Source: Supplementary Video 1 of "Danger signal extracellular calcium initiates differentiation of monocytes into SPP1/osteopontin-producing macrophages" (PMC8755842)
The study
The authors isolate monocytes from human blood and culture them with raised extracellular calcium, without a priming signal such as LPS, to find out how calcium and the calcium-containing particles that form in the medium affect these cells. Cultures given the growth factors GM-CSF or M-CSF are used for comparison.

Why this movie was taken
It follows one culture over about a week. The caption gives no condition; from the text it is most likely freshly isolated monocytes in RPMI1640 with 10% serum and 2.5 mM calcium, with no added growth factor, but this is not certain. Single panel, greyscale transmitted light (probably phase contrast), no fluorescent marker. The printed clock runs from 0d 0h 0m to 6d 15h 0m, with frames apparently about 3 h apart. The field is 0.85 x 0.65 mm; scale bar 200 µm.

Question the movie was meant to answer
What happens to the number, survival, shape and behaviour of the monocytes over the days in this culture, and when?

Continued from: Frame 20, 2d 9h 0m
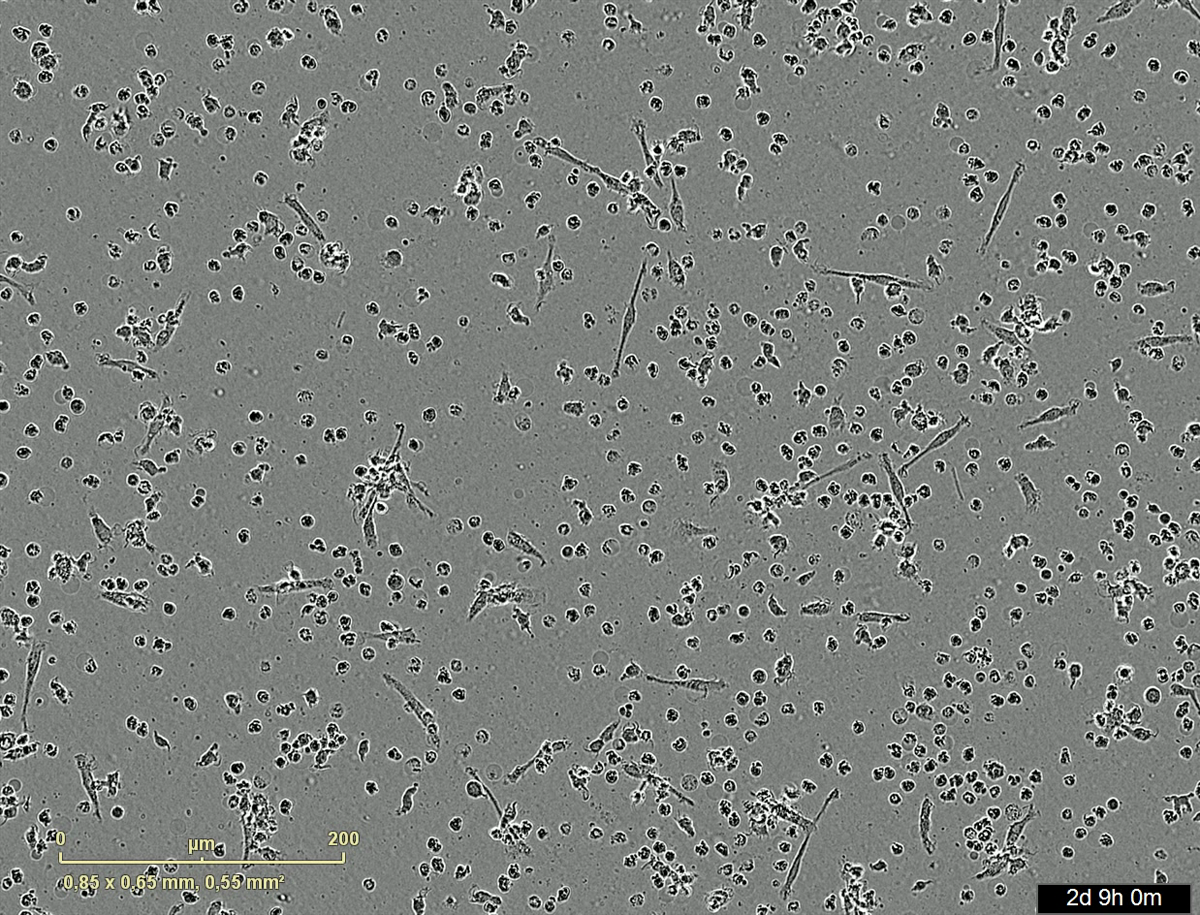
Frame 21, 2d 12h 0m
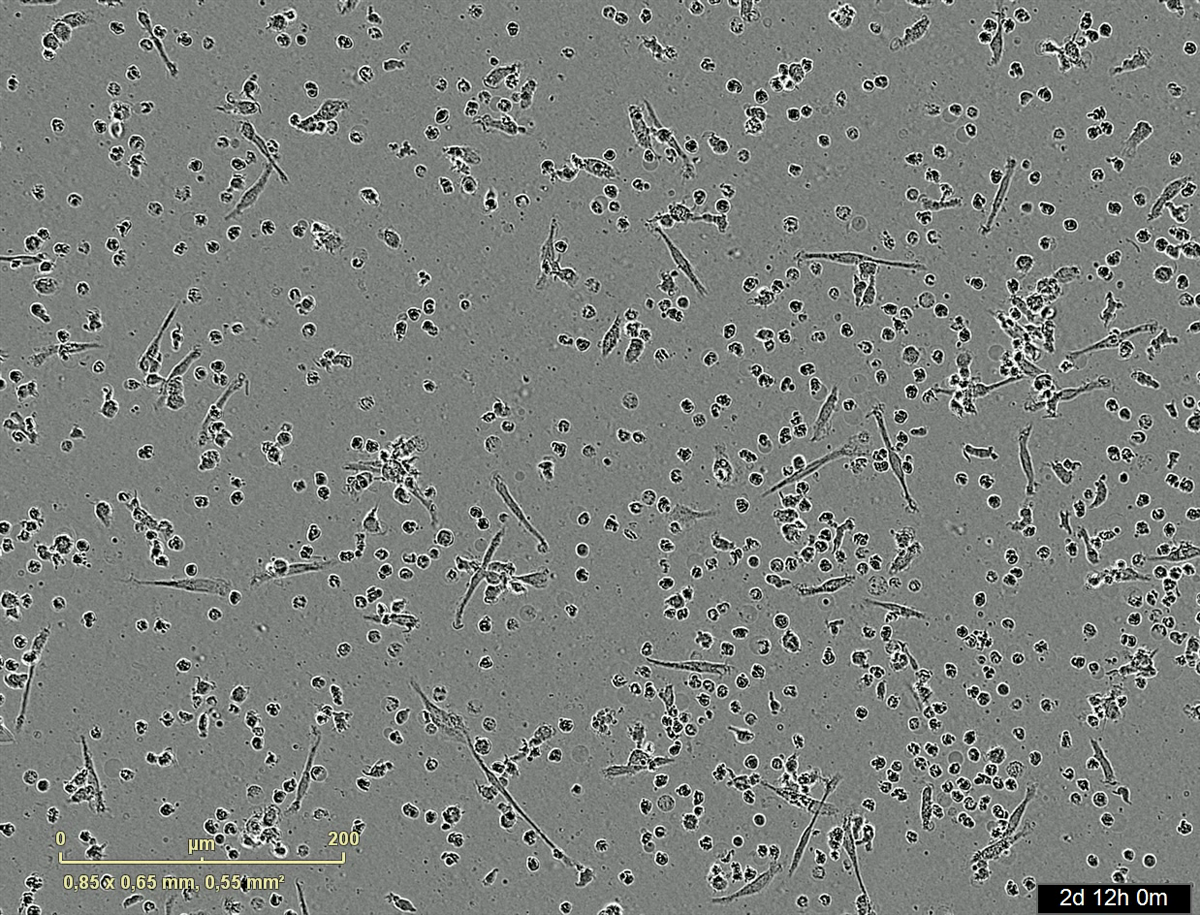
The monocytes' elongation programme is consolidating: many spindles now hold their ground while extending, and probably 30 or more are present. Right of centre, one has stretched from about 55 to 80 µm in place, and its neighbour has widened into a broad, ruffled end, probably an actin-rich leading lamella pulling against adhesions at the tail. Several others have kept their position and angle, so last note's picture of quick release and relocation applies to only some cells, such as the long central spindle, which has gone. Near the lower centre, one slender process reaches roughly 130 µm, apparently abutting a broader granular cell.

At upper right, a small cluster has grown into a longer chain of cells, with spindles extending from or meeting its edges. Because it gained cells, at least some of them must have arrived; this shows recruitment and does not by itself support spindles spreading out of aggregates.

Round cells are slightly fewer again, by several per cent, through conversion, death or detachment. Balloons and fragments persist without a surge.

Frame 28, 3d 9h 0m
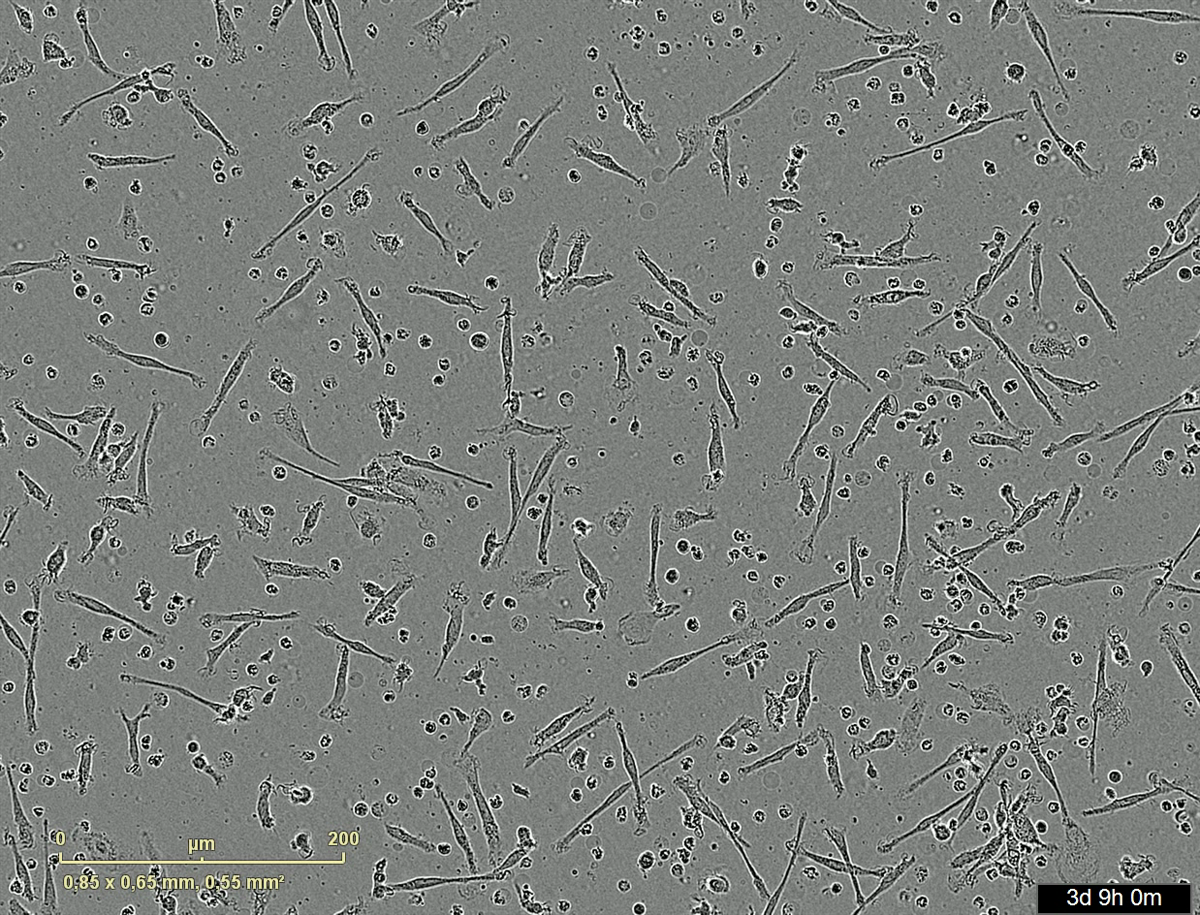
Elongation has become the dominant programme among the surviving monocytes. Roughly 100 spindles are now present, many 60 to 110 µm long, against about 30 at the start of this interval. Round cells still prevailed at 2d 18h, and most of the switch was evident between then and 3d 6h. One spindle right of centre has held its place for about 9 h at nearly 100 µm, implying firm adhesion, while many neighbours moved or turned. The upper-right cluster opened and spindles now occupy its site, which fits cells spreading out of aggregates but equally spindles moving in.

This is also the time of greatest loss. Round cells have fallen by roughly 40 to 50% in 21 h, some 300 in view, while spindles rose by about 70, so conversion explains only a minor part; death, detachment and probably clearance by the new macrophage-like cells must account for the rest. The fall was steady, with no single wave, and visible debris understates it. Pale, broad, granular bodies could be flattened macrophages or dying remnants. A tight, debris-rich aggregate persists at lower right.

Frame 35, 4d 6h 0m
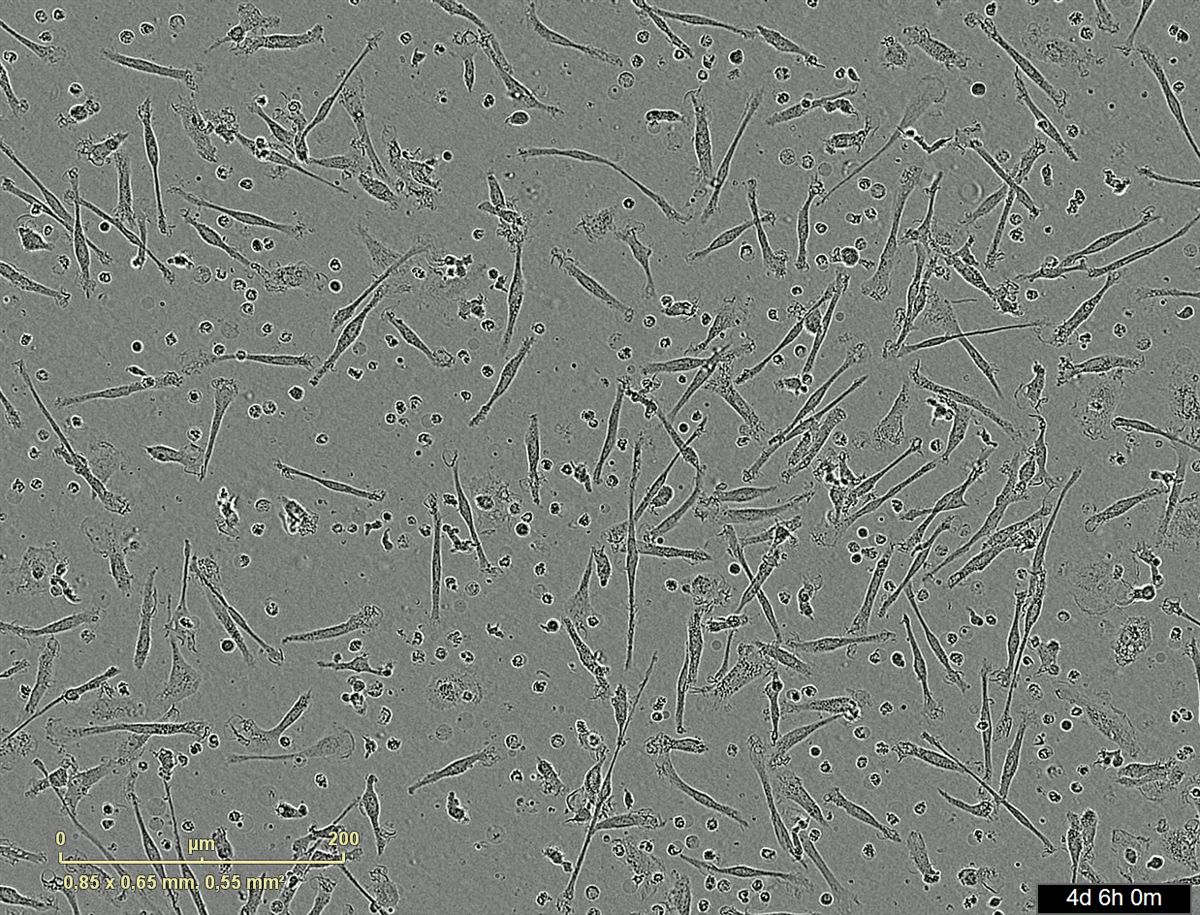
The surviving monocytes are moving from conversion to maturation: spindle number rises only modestly above the earlier 100 or so, but many cells are longer and more spread. Near the centre, one spindle held its place from 4d 0h while stretching from roughly 120 to about 160 µm by 4d 3h, then stopped lengthening. Its single thick middle suggests one cell pulled between firm end adhesions, though two overlapping cells are possible. Other cells now end in thin fans, probably actin-rich lamellae.

A parallel group has formed on the right side: its members shared a diagonal by 3d 21h, when the group lay near the lower edge of view, and still do, while cells elsewhere keep mixed directions. It lies right of centre from 4d 0h because the imaged view moved by about 0.2 mm, not because the spindles gathered there. The local order fits neighbours guiding one another by contact rather than a field-wide cue.

Broad, pale, granular cells look more common, especially toward the right edge, although part of that area has only just come into view. Some are probably flattened macrophages, but dying remnants remain possible. Round cells persist, slightly fewer. The tight lower-right aggregate is no longer evident, probably dispersed, and fine debris looks sparser, which could reflect phagocytic clearance or the change of area; no uptake is visible.

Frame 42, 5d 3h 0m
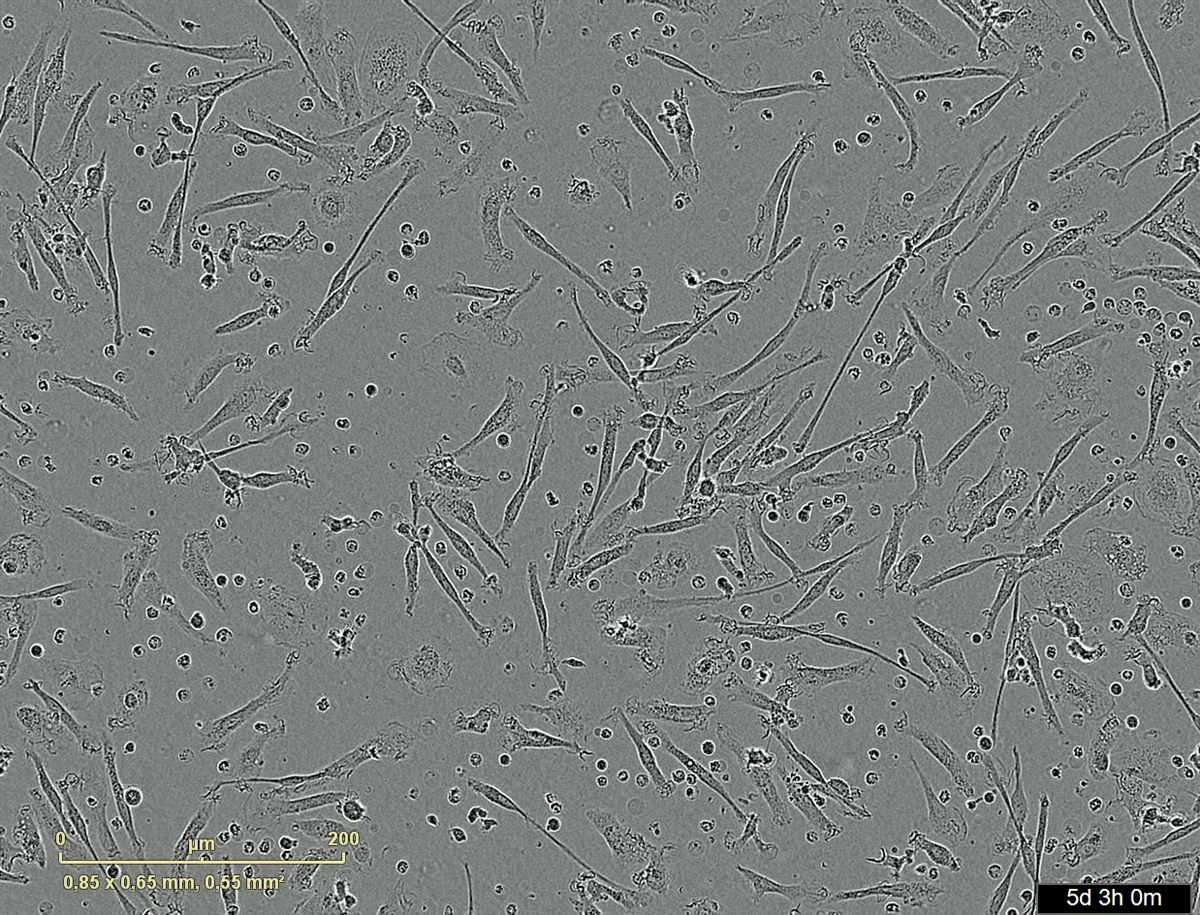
The surviving monocytes have largely stopped adding spindles and are remodelling as a mature, macrophage-like population. Spindle number stays near 100 or slightly more, while many cells have broadened into ribbons or wide-ended forms. More cells are also flat and pale. Several have a thin, rounded margin around a granular centre, probably the nuclear region, which favours well-spread living macrophages over my alternative of dying remnants, though some ragged ones could still be dying.

The parallel group right of centre tightened through this interval, becoming most orderly from about 4d 21h and remaining nearly as well aligned at 5d 3h. Its members kept changing position while the shared diagonal persisted, so the alignment is probably maintained by contact among crawling cells rather than by fixed adhesions. The 160 µm central spindle had lost that form by 4d 18h, so even the longest cells remain dynamic.

Round cells look somewhat fewer without a matching rise in spindles, suggesting continued death, detachment or clearance. Refractile clumps touch some spread cells, but uptake is not resolved.

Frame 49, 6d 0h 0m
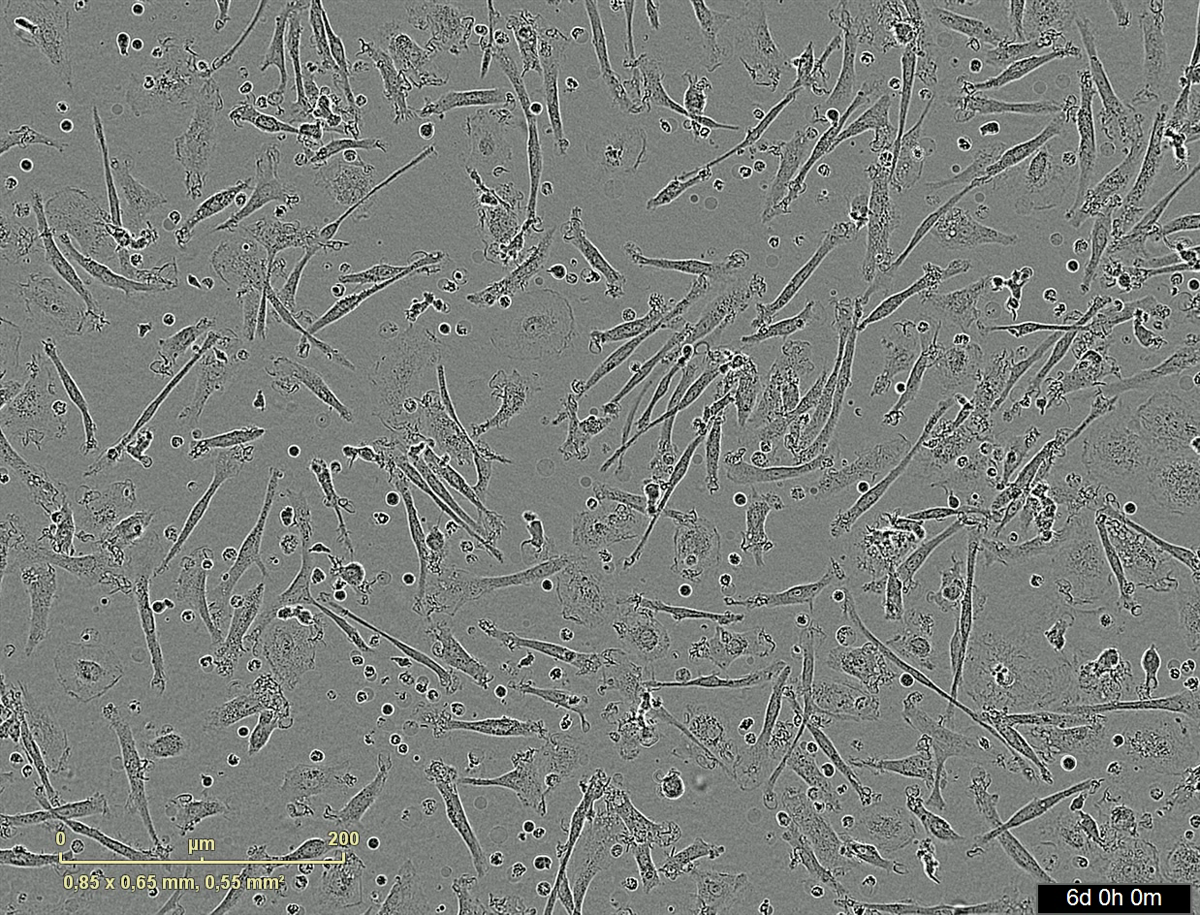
The surviving macrophage-like cells are now diversifying in shape rather than adding spindles. Spindle number stays near 100, but flat, rounded cells with a thin margin around a granular centre are more common, some 60 to 75 µm across, and several abut one another near the right edge. Such symmetrical spreading probably reflects adhesion around the whole margin, without the rear contraction that keeps a cell polarised. They may derive from spindles or directly from round cells; no conversion is traced.

Spindles remain motile: the diagonal group right of centre persists while its members rearrange every 3 h. A second bundle, left of centre and tilted the other way, gathers beside refractile debris by 5d 18h and remains, supporting local contact guidance over a field-wide cue.

Some granular, vacuole-filled cells lie among refractile clumps at right, suggesting phagocytic loading, although degeneration is possible. Round cells are similar or slightly fewer, and there is no surge in death.

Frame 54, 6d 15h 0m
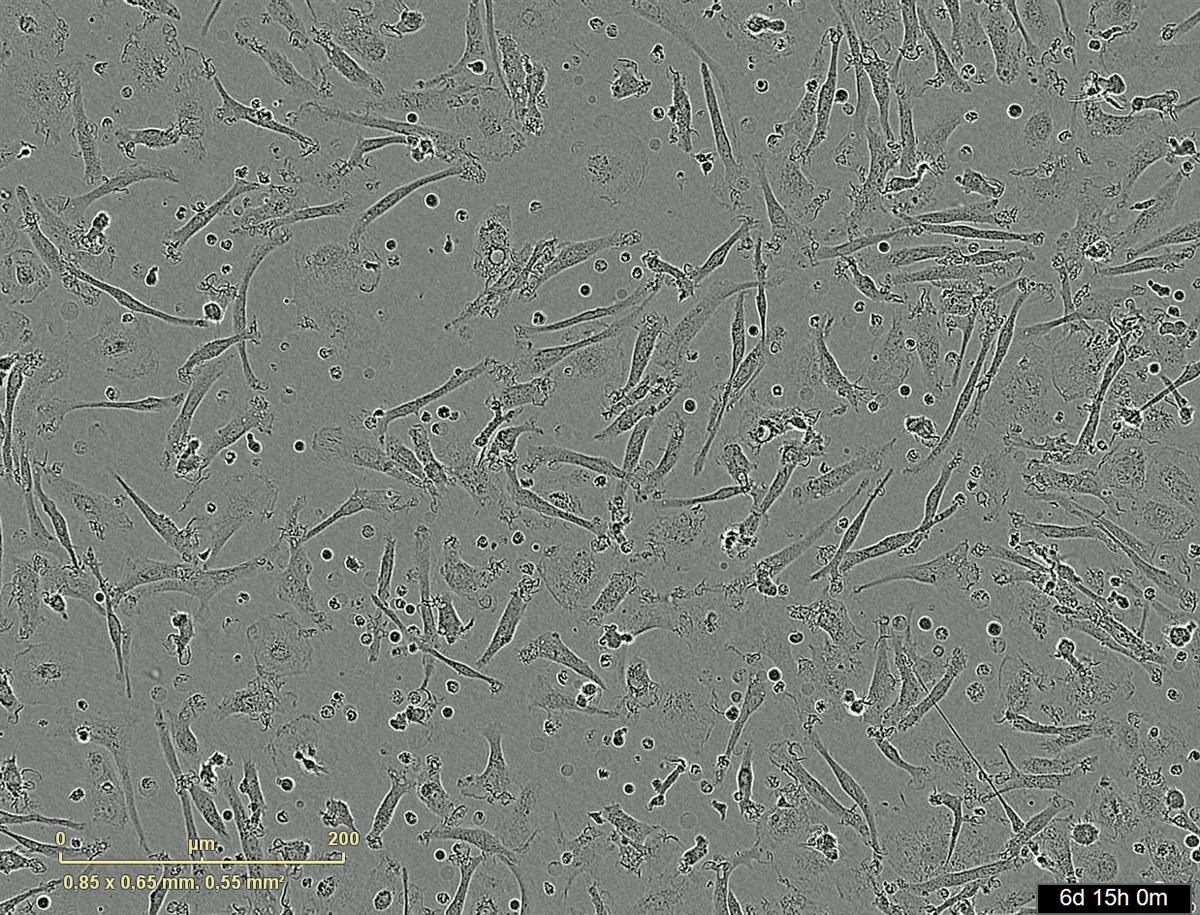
The surviving cells have reached a dynamic steady state: they stay macrophage-like, but keep moving and reorganising rather than adding spindles. Spindle number remains near 100, perhaps slightly lower. The left-of-centre bundle dispersed by about 6d 9h, while the diagonal group right of centre stayed tightly parallel until 6d 12h, then loosened as a differently oriented row became clear above it. Alignment is therefore local and temporary, fitting contact guidance with adhesions made and released within hours.

Flat, round cells still occupy much the same area near the right edge, and one above centre appears to have held its place, so they are probably more sessile than spindles. A taut, roughly 110 µm thread at lower right is probably a stretched tail or retraction fibre.

Round cells and refractile debris persist without a surge in death. Over the week, a much-reduced population has survived and differentiated in shape; without a control here, calcium cannot be named as the cause.

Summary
Blood monocytes begin as round, weakly attached cells that must gain survival signals and adhesion or die. Within 3-6 h a subset polarised, probably through actin protrusion and myosin contraction, while a minority fragmented. From 9 h the cells formed reversible clusters that crept or re-formed within a layer that did not drift; the jumps in position at 0d 18h and 4d 0h were changes of the imaged view. Most cells stayed round or briefly polarised through 1d 12h, near their starting number, with smooth balloons suggesting some lytic death. Lasting elongation began around 1d 15h, and the steep loss of round cells began with it. Spindles rose from about ten at 2d 0h to 30 or more at 2d 12h and roughly 100 by 3d 9h, while round cells in view fell from about 1,000 at 1d 12h to about 580 and then 290. From 4d the survivors mainly enlarged, broadened and rearranged, and flat, round cells became more common. By 6d 15h large spindles and flat cells dominated among small round bodies and refractile debris. This looks like monocyte-to-macrophage differentiation with substantial attrition, probably aided by phagocytic clearance, though no uptake was resolved.

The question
The movie answers much of this. Shape and behaviour are clear: 0d 0h shows round cells, 0d 15h clusters and polarised cells, 1d 12h a still mostly round population, 2d 12h established elongation, and 6d 15h large, spread, macrophage-like survivors. Number is clear in outline: more than 1,200 round cells at the start changed little for a day and a half, fell steeply and steadily from about 1d 15h to 3d 9h, then declined slowly to fewer than 200. Roughly 100 spindles are under a tenth of the starting number; flat cells add to the survivors but were not counted. Death was visible from the first hours, yet most loss came in that two-day window, without one abrupt wave, and conversion to spindles explains only a minor part. Clearance, detachment, clusters and overlapping outlines still prevent a true survival rate. Without markers or a low-calcium control, neither macrophage identity nor calcium's role is shown.

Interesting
Loss and differentiation began together, after a day and a half in which number changed little. The same trigger may kill some monocytes and convert others, or dying cells may supply material and signals that support the survivors, but either link is a guess. A death dye imaged every few minutes, caspase-1 and gasdermin-D inhibitors, and a low-calcium control would separate these.

Spindles appeared beside some opening clusters from 2d 9h. Clusters may supply contact or secreted signals for differentiation, although incoming spindles could look similar and one cluster was gaining cells; confidence is low. Sparse plating, adhesion-blocking antibodies and imaging every few minutes would test this.

The survivors took two main shapes, motile spindles and apparently more sessile flat, round cells. These could be separate fates, perhaps from different monocyte subsets, or interchangeable adhesion states. The shapes are certain, their relationship is not. Sorting classical and non-classical monocytes, then tracking labelled single cells with macrophage markers, would separate these.

Spindles formed local parallel groups; one on the right side was ordered by 3d 21h and kept the same diagonal into the last day while its members rearranged and cells elsewhere had different or mixed directions. This favours contact guidance over a field-wide cue, with moderate confidence; shared tracks of matrix or debris are an alternative. Frequent tracking, density changes and patterned or freshly coated surfaces would distinguish them.

